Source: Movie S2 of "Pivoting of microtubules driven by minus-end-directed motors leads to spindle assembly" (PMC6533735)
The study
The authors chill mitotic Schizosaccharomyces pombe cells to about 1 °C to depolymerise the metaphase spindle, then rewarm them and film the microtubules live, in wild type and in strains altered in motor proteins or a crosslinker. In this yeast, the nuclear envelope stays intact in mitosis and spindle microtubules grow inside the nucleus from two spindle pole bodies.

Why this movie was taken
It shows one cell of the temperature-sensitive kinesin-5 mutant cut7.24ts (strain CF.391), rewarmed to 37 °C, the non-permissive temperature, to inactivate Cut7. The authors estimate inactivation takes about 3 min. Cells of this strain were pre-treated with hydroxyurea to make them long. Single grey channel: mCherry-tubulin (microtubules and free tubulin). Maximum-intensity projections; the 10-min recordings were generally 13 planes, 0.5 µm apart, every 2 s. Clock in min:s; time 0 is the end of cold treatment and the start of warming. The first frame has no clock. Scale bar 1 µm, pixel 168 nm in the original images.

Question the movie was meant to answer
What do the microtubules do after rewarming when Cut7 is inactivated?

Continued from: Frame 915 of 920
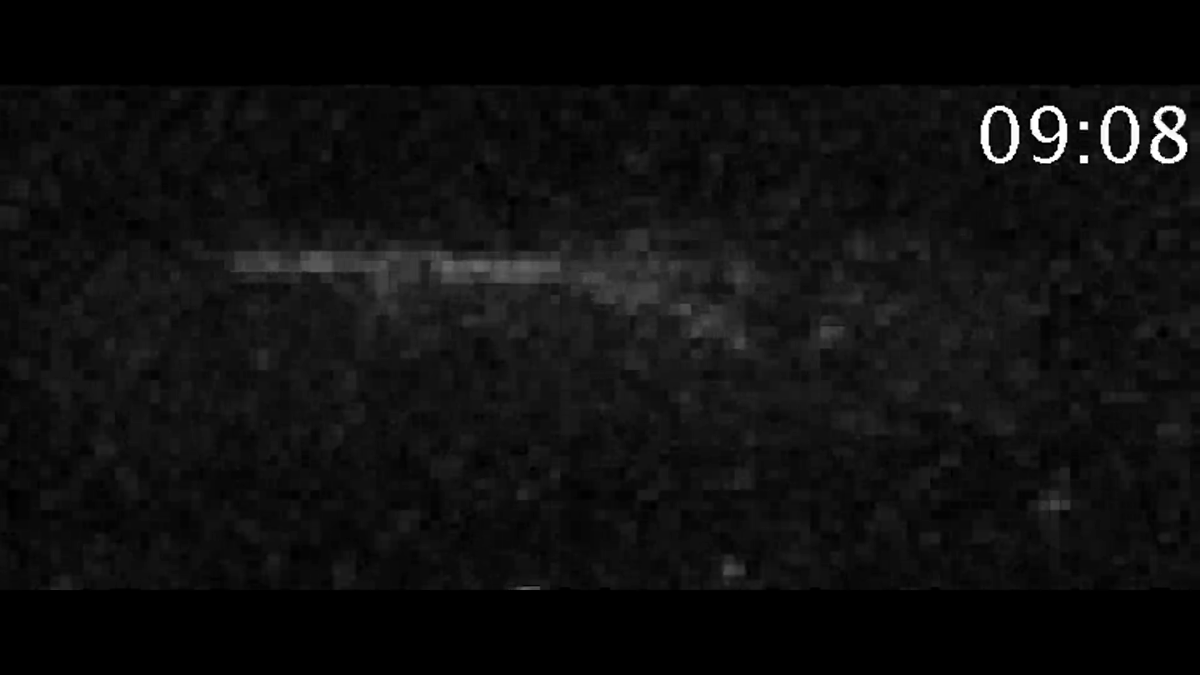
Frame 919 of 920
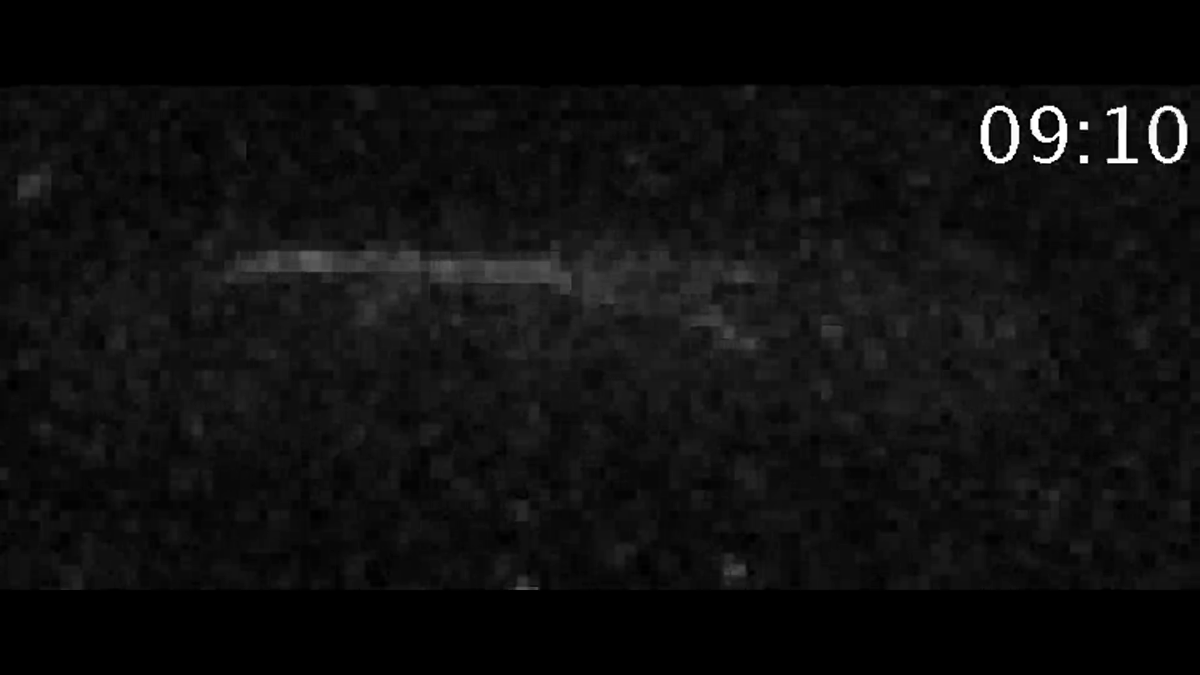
The array did not measurably change in this single 2-s step. The bright bundle keeps its length of about 5–6 µm, and with the fork the whole array spans about 8 µm. The weaker side branch and the patchier fork arms differ no more than dim mCherry-tubulin flickers between exposures, so the partial unzipping or polymer loss at the fork still stands, but is not advanced.

The recording therefore ends with microtubules that assembled, aligned and grew long, and stayed bundled about 6 min after Cut7's estimated inactivation. Polymerisation and bundling evidently do not need continuous Cut7 activity, and Ase1 or other motors probably hold the bundle together. Early bridging happened while Cut7 was probably still partly active, so this cell cannot show whether Cut7 is needed for that step. The side branch and fork arm, about 6 µm apart, are best read as two separated poles overshot by each other's microtubules; no collapse under kinesin-14 pull was seen. A pole marker would decide this.

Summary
In fission yeast's closed mitosis, two spindle pole bodies grow microtubules inside the intact nucleus. Antiparallel overlaps are crosslinked by Ase1 and slid apart by Cut7 against inward kinesin-14 pull. Before warming, this nucleus held mostly diffuse mCherry-tubulin and two weak foci about 2.2 µm apart, probably the poles. From 00:00 to 00:20 both brightened, and one grew two arms. Its inner bundle pivoted about 20° as it grew, met the other pole's bundle at about 130° by 00:46, formed an arch by 00:58, then rotated into a nearly straight bar by 01:46, when Cut7 was probably still partly active. From about 02:20 the bar opened into an X of two crossing bundles. Polymerisation and bundling continued, giving a bar of about 5 µm by roughly 06:00, with a forked end and a recurring side branch. The branch and the shorter fork arm stayed near the original foci, about 3 µm apart, until about 04:00, then moved apart to about 6 µm by 09:10, when the whole array spanned about 8 µm. The bundle's total signal held steady from about 02:20 while the free pools fell two- to three-fold, so the dimming is mainly bleaching and spreading. Poles were unlabelled throughout.

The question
The movie answers partly. After rewarming, microtubules regrow within seconds (00:06–00:20), pivot, meet and align into a probable bipolar spindle (00:58–01:46). Around Cut7's estimated inactivation at 3 min the spindle loses its focused ends: microtubules splay and overshoot (02:20–03:56), yet keep growing and stay bundled to 09:10. Growth and bundle maintenance therefore seem not to need continuous Cut7. The movie does not show whether initial alignment needs Cut7, because that came before full inactivation. The expected collapse of the poles together was not seen; the two candidate pole sites never approached each other, though only a pole marker could prove it. In the authors' cells with working Cut7 at 24 °C (Movies S1 and S3), the regrown bar instead ends at its Sid4-marked poles, without such overshoot. That supports a role for Cut7 in keeping ends focused, but strain and temperature also differ, so one cell cannot assign the splaying to Cut7 loss.

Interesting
1. Two foci were present before warming, and growth began at them. Cold-resistant stubs or tubulin retained at the poles could seed rapid regrowth. Confidence is fairly good, since averaged exposures place both at fixed sites although single exposures flicker. A pole marker (Sid4 or Cut12) with γ-tubulin, imaged during chilling, would test this.

2. Growth was unequal: one focus produced an inner bundle and a nearly 3 µm outward arm while the other stayed compact (00:06–00:46). The poles may differ in nucleation capacity, perhaps by age. The asymmetry is fairly clear, although focus contributes; its cause is a guess. Comparing many cells with an age-reporting pole marker would test it.

3. The side branch and the shorter fork arm moved apart after about 04:00, when Cut7 should be gone. If they are poles, something else separates them: growing microtubules pushing, or Klp9, although in cells lacking Cut7 and Pkl1 Klp9 joins the spindle only just before anaphase elongation [PMC5442317]. Growth of the arms themselves is the alternative. Confidence is moderate for the widening and low for its cause. Imaging a pole marker, Ase1, Mal3 and a nuclear envelope marker, with and without Klp9, would distinguish these and show whether the bundle deforms the envelope.

